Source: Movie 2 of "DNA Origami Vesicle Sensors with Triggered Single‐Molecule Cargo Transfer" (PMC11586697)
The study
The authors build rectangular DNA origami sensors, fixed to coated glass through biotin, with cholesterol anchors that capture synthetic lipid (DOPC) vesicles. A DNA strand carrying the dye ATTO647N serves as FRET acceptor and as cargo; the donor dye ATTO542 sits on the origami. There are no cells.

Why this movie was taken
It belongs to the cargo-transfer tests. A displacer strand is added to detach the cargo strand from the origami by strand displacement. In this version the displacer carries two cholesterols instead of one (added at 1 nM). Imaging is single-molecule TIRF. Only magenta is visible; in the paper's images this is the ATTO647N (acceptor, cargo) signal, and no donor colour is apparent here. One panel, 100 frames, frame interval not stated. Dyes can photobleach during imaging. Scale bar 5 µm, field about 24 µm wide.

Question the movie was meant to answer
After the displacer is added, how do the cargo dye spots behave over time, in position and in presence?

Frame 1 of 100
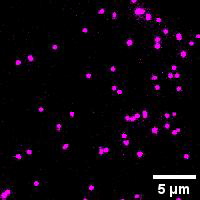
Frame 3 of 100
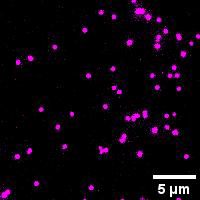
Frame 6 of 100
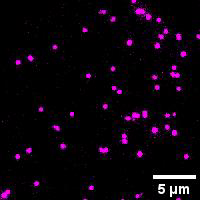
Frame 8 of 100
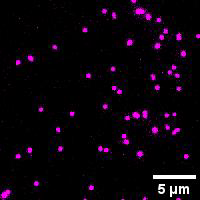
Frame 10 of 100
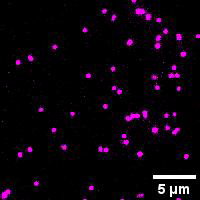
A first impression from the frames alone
A carrier shuttles between two fixed neighbours for the whole movie without escaping or being captured. The mobile spot is between the fixed neighbours at frame 1, near the middle one at 6, above the left one at 22–29, overlapping the left one at 40 and 57, back by the middle one at 51 and 77–80, and between them again at 97. It stays lit and keeps revisiting the same few places. The range is too large for a short biotin or strand tether. Inference: a vesicle gripped in turn by cholesterols on two sensors, or a carrier on one long tether. As established knowledge, a partly unfolded origami scaffold of several thousand nucleotides could reach micrometre scale. Vesicle hand-over between sensors is not described in the background.

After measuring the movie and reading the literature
A caged cargo spot wanders beside fixed neighbours
One glowing cargo spot stays lit in all 100 frames while roaming a patch about one micrometre wide, mostly around an emptier middle, and it never comes close enough to one of its two fixed neighbours to show that it is handed between them.

What cannot be tested comes first: the files hold no lipid or origami colour, no donor signal and no frame interval, so carrier and cause stay unproven.

The first reader saw a mobile cargo spot wandering between two fixed spots for the whole movie. The pixels bear out the wandering, in one object. Fitting each frame with the fixed neighbours held still places the spot in all 100 frames, two of them ambiguous. It covers 0.86 by 0.96 µm and its squared displacement flattens, so it is caged. Three of four fixed reference spots hold to a tenth of a pixel.

The spot favours three places and nearly avoids the middle: 6 of 100 positions, where disc simulations average about 27. Only 1 of 28 changes of place skips the state beside the left neighbour. The simulated discs were somewhat smaller and smoother than the real track, the tests were chosen afterwards, and a hollow ring reproduces the emptiness and in part the order. The path learnt from the first half describes the second half only slightly better than chance. Of eight mobile objects measured, only this one is hollow.

Hand-over between the two sensors is not supported. In 0 of 100 frames does the spot come within 0.25 µm of the middle neighbour, yet a 100 nm vesicle on a 70 by 100 nm origami would nearly coincide with it. It does approach the left one. An unfolded-scaffold tether also fails: the supplement's chain formula gives about 54 nm (arithmetic), and a tethered spot should be densest in the middle.

The plainer reading, at about 65%, is a vesicle loosely stuck to the glass and corralled by local obstacles or sticky patches. Seven other mobile objects cover 0.3-1.2 µm, though one moves slowly and drift-like. The paper says vesicles adhere to the glass, collect cargo and show motion after single-cholesterol displacement. It gives no tracks.

The paper says the double-cholesterol movie lacks mobility. The main movie has 12 of 58 mobile track segments; the other has 2 of 34, from one spot. The main movie is therefore more likely the single-cholesterol one, against the supplied label. If the label is right, it contradicts the text.

The nearest results opened are the source paper itself and vesicles moving on DNA-bearing surfaces. What remains new is one spot's measured confinement. Lipid and origami labels in separate colours would decide between corral and docking.

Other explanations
1. Vesicle gripped alternately by cholesterols on the left and middle sensors, about 5%. For: preferred places, fixed spots nearby, close approach to the left spot (0.07 µm minimum). Against: 0 of 100 frames within 0.25 µm of the middle spot; place A is about 0.65 µm from the left spot with no visible partner.
2. Long unfolded-scaffold tether, about 4%. For: contour length suffices. Against: by the SI chain formula 7249 nt span about 54 nm rms (arithmetic), and a tether cloud should be densest in its middle. Not tested with nuclease or without vesicles.
3. Motion around an obstacle or along an unseen edge, fibre or tubule, about 15%. For: empty middle, 27 of 28 changes involve C, two other objects elongated 5.6:1 and 5.9:1. Against: polyline residual 0.43 px against disc null 0.56-0.68 for this spot, but four of the other six tested lie inside their null range or above its mean and the other two only just below it; the path from the first half left 0.54 px in the second half, barely below the null; one elongated object was fitted beside a fixed neighbour; annuli do not reproduce the clustering strength.
4. Sticky unlabelled sites, such as dark or bleached sensors, at A, B and C, about 8%. For: clustering. Against: C dwells are mostly 1-2 frames (11 of 14).
5. Overlap, clipping, drift or compression, about 3%. Against: checks.

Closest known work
Nearest, opened: PMC11586697 (source): same system, reports moving red spots and vesicles adhering to the surface. What is left as new: only a measured confinement and uneven occupancy for 1 spot.
PMC12080341 (opened by keyword): vesicles with DNA linkers diffusing on a ligand surface, with about 5-6% static, possibly from nonspecific adhesion or trapping. Same: surface-bound mobile vesicles. Differs: designed linkers and gradients.
PMC8517973 (opened by keyword): cholesterol-DNA tethered vesicles tracked in TIRF on a fluid bilayer. Differs: the tether diffuses; 'confined' there means near a wall.
PMC12800489 (opened by keyword): liposomes tethered by cholesterol-DNA on BSA-blocked glass; binding counts, no motion in passages read.
PMC8565350 (opened by keyword): DNA tiles, cholesterol and strand displacement; no surface hopping in passages read.
PMC10214370 and PMC6107293 (not opened): virus motion on receptor surfaces; leads only.

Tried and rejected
- Drift: 3 of 4 fixed spots steady, one not. Repeated or spliced frames: frame differences are smooth, none near zero.
- Overlap faking place C: simulated 95% error 0.4 px or less; the simulation was a disc with an assumed noise level.
- Filled disc: disfavoured by middle count and clustering, with the mismatches given above.
- Line-like tracks in all mobile spots: not claimed.
- Hollow middle as a general feature: r4/r2² 1.35-3.4 in seven others against 1.19 here, so no.
- Long single-strand tether: size argument only.

